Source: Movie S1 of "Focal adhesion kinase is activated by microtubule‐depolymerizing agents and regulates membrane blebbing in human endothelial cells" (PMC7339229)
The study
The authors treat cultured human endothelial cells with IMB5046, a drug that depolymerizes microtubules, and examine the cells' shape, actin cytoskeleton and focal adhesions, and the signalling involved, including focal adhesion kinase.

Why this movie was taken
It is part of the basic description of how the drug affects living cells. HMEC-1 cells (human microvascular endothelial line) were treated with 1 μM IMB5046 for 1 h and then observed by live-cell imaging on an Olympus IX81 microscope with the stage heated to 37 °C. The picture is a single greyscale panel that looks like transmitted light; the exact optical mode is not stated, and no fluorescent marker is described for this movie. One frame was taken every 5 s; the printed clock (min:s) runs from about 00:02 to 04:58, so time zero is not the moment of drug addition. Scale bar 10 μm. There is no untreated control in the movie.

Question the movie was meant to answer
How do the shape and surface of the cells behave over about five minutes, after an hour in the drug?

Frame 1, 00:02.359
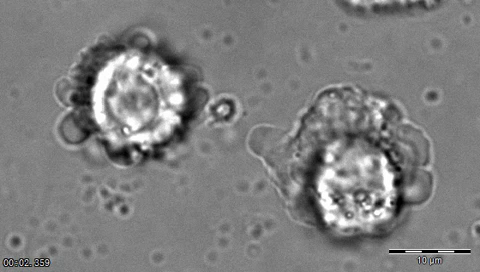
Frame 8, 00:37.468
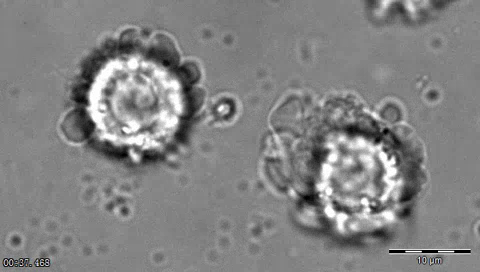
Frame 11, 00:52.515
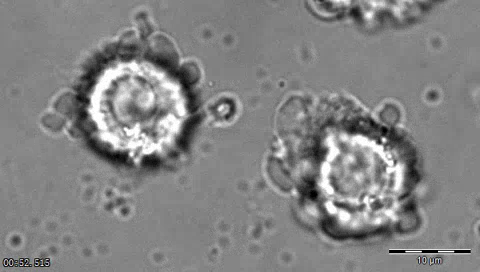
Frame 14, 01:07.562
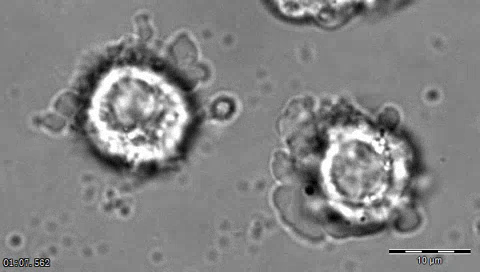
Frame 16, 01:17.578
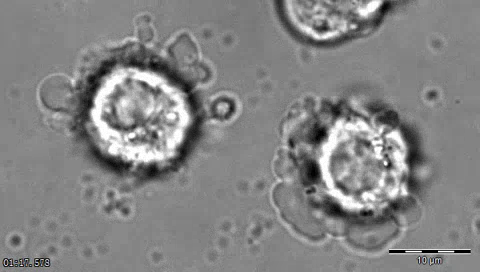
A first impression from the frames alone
The blebbing sector travels once around the right cell in about 3.5-4 minutes, like a slow circus movement. Seen in frames: the textured, lobed part lies on the upper side at 00:02, with lobes upper left by 00:17-00:42. It is on the lower left at 01:07, left and underside at 01:17-01:27, underside at 02:07-02:22, lower right and right at 02:32-02:57, upper right and top at 03:12-03:38, and top to upper left at 04:23-04:48. The lower left flank, which inflated at 01:02-01:07, inflates again at 04:58. The order is consistently counterclockwise as viewed, for about one full turn and the start of another. The earlier notes logged these as separate local events, and the summary described them as two-part, compact, two-part again; one travelling sector explains the sequence more simply. Established knowledge: blebs that propagate around the circumference (circus movements) are known in dissociated embryonic cells, and cortical oscillations are known after microtubule loss. Inference: detachment spreads into neighbouring weak cortex ahead while rebuilt, contractile cortex behind it is refractory, giving the wave a direction. Some blebs open outside the sector (top at 01:37-02:17, left flank at 02:32), so the wave is a bias, not a strict rule. Only one revolution of one cell is seen.

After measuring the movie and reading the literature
Blebbing zone circles once around one drug-treated cell
In one of two human endothelial cells filmed after a microtubule-dissolving drug, the blistering side moved counterclockwise once around the edge in about four and a half minutes, mostly by new blisters opening ahead while old ones stayed in place, with little turning of the cell itself in the first three minutes.

Two rounded endothelial cells, an hour into a microtubule-dissolving drug, bleb continuously. Each comes to divide into a bright compact body and a pale lobed side. The claim was that in the right-hand cell the lobed side travels once around.

It does, in this one of two cells. The direction from compact body to whole-cell centroid turns counterclockwise from top through left, underside and right, back to top and on to the upper left: +390° in 296 s, R2 0.97 against a constant rate, while the body makes the mirror-image orbit. A turn takes about 4.4-4.8 min, not 3.5-4. It is uneven: fast in f12-25 and f29-40, slightly reversed in f25-29, slow after f40. Stage drift is negligible.

The important rival is that the cell simply turns. For the first 35 frames it does not: texture in the body rotates less than 10° net while the sector advances about 262°, and the same test recovers an added turn of 6.6° in nine of nine control pairs. Three large blebs stay where they opened while the zone moves on. After f35 the body does turn some 40°, so late motion is mixed, and rolling out of the plane cannot be tested here.

A hand log of 28 bleb births, not blinded, fits a counterclockwise moving position (286 s per turn, permutation p=0.0004), births leading the sector axis by about 62°; 20 lie within 90° of it and 8 do not. The automated edge-speed test was inconclusive: it did not beat a time-shift null, probably because the dark halo of the moving body swamps it.

It is not shown to be general. The neighbour's sector wanders about 62° over f20-60; earlier its outline is too poor to judge. The cell in Figure 1B keeps its sector for 150 s. In Movie S2, with FAK inhibited, both sectors shrink in place. One turn cannot establish a persistent wave, and with 50 s blocks the direction test gives p=0.06.

The proposed mechanism, detachment spreading ahead and refractory contracted cortex behind, is untested. A contraction travelling round the cortex and pushing the body across would look the same.

The source text and the figures viewed give bleb lifetime, cortex detachment and the Rho/ROCK/FAK pathway, not bleb order or direction. Contraction waves circling mouse blastomeres are in print (PMC8982894), as are vigorous contractions after microtubule loss (PMC2705188). Circling blebs in embryo cells are established knowledge I could not retrieve. This is a real, single example of a known kind of behaviour in a new setting.

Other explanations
1. Rigid in-plane rotation carrying a fixed lobed region: rejected for f1-35 (working control); contributes about 40° in f35-60. About 5% as main cause.
2. Out-of-plane rolling: not testable without 3D. Against: interior and granule cluster stay in place over f13-30. For: texture correlation falls to 0.4-0.6 in places around f29-41, where rolling or refocus could hide. About 20% as a contributor.
3. Chance wandering of a polarised two-part shape that made one circle: for it, the neighbour's sector only wandered about 62° in 200 s, the Fig 1B cell kept its sector for 150 s, and the coarse-block test gives p=0.06. About 35% that there is no persistent wave.
4. A contraction moving round the cortex that pushes the body across, with blebs following: not separable in transmitted light, because body orbit and sector position are one coupled measurement. About 40% as the driver.
5. Drift, focus or splice artefact: drift is small. Under 2%.

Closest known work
Nearest opened: PMC8982894 (passages): periodic cortical contraction waves travel around mouse blastomeres, period 80-150 s; similar waves noted in cultured cells and oocytes. Same: activity circling a rounded cell. Differs: contraction waves in embryonic cells, no bleb zone. Left as new: bleb births, not contraction ripples, circling a human endothelial cell after microtubule loss, seen in one cell.
PMC2705188 (opened, passages): nocodazole makes non-adhering DT40 and NIH3T3 cells contract through RhoA; the authors say these are not blebbing, and in mitotic cells contractions start at multiple random locations. Same trigger; no circling in the passages read.
PMC7339229 (opened; source paper): same cells and drug; no circulation described.
PMC9337749 and PMC4552846 (opened, keyword search only): no match for circus, rotation or propagation.
PMC4522647, PMC6375592, PMC7817837: search openings only.
Circus movements of dissociated amphibian and fish embryo cells are established knowledge; searches did not return those papers, so this is a lead, not a tested comparison. Cortical oscillation papers (Paluch 2005, Pletjushkina 2001) were seen only as references.

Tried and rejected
First outline segmentations leaked into debris and the third cell and were replaced. Edge-speed kymograph about a fixed centre: inconclusive. Left cell of S1: over f8-14 the measured angle sweeps about 260° clockwise, but at offsets of only 2-6 px with an outline leaking into debris; I treat it as uninterpretable, neither for nor against. S2 angles after about f20 are meaningless because the cells are round. A FAK effect on circulation is not claimed: the interval between S1 and S2 is unknown, and the sector was already slow at the end of S1.

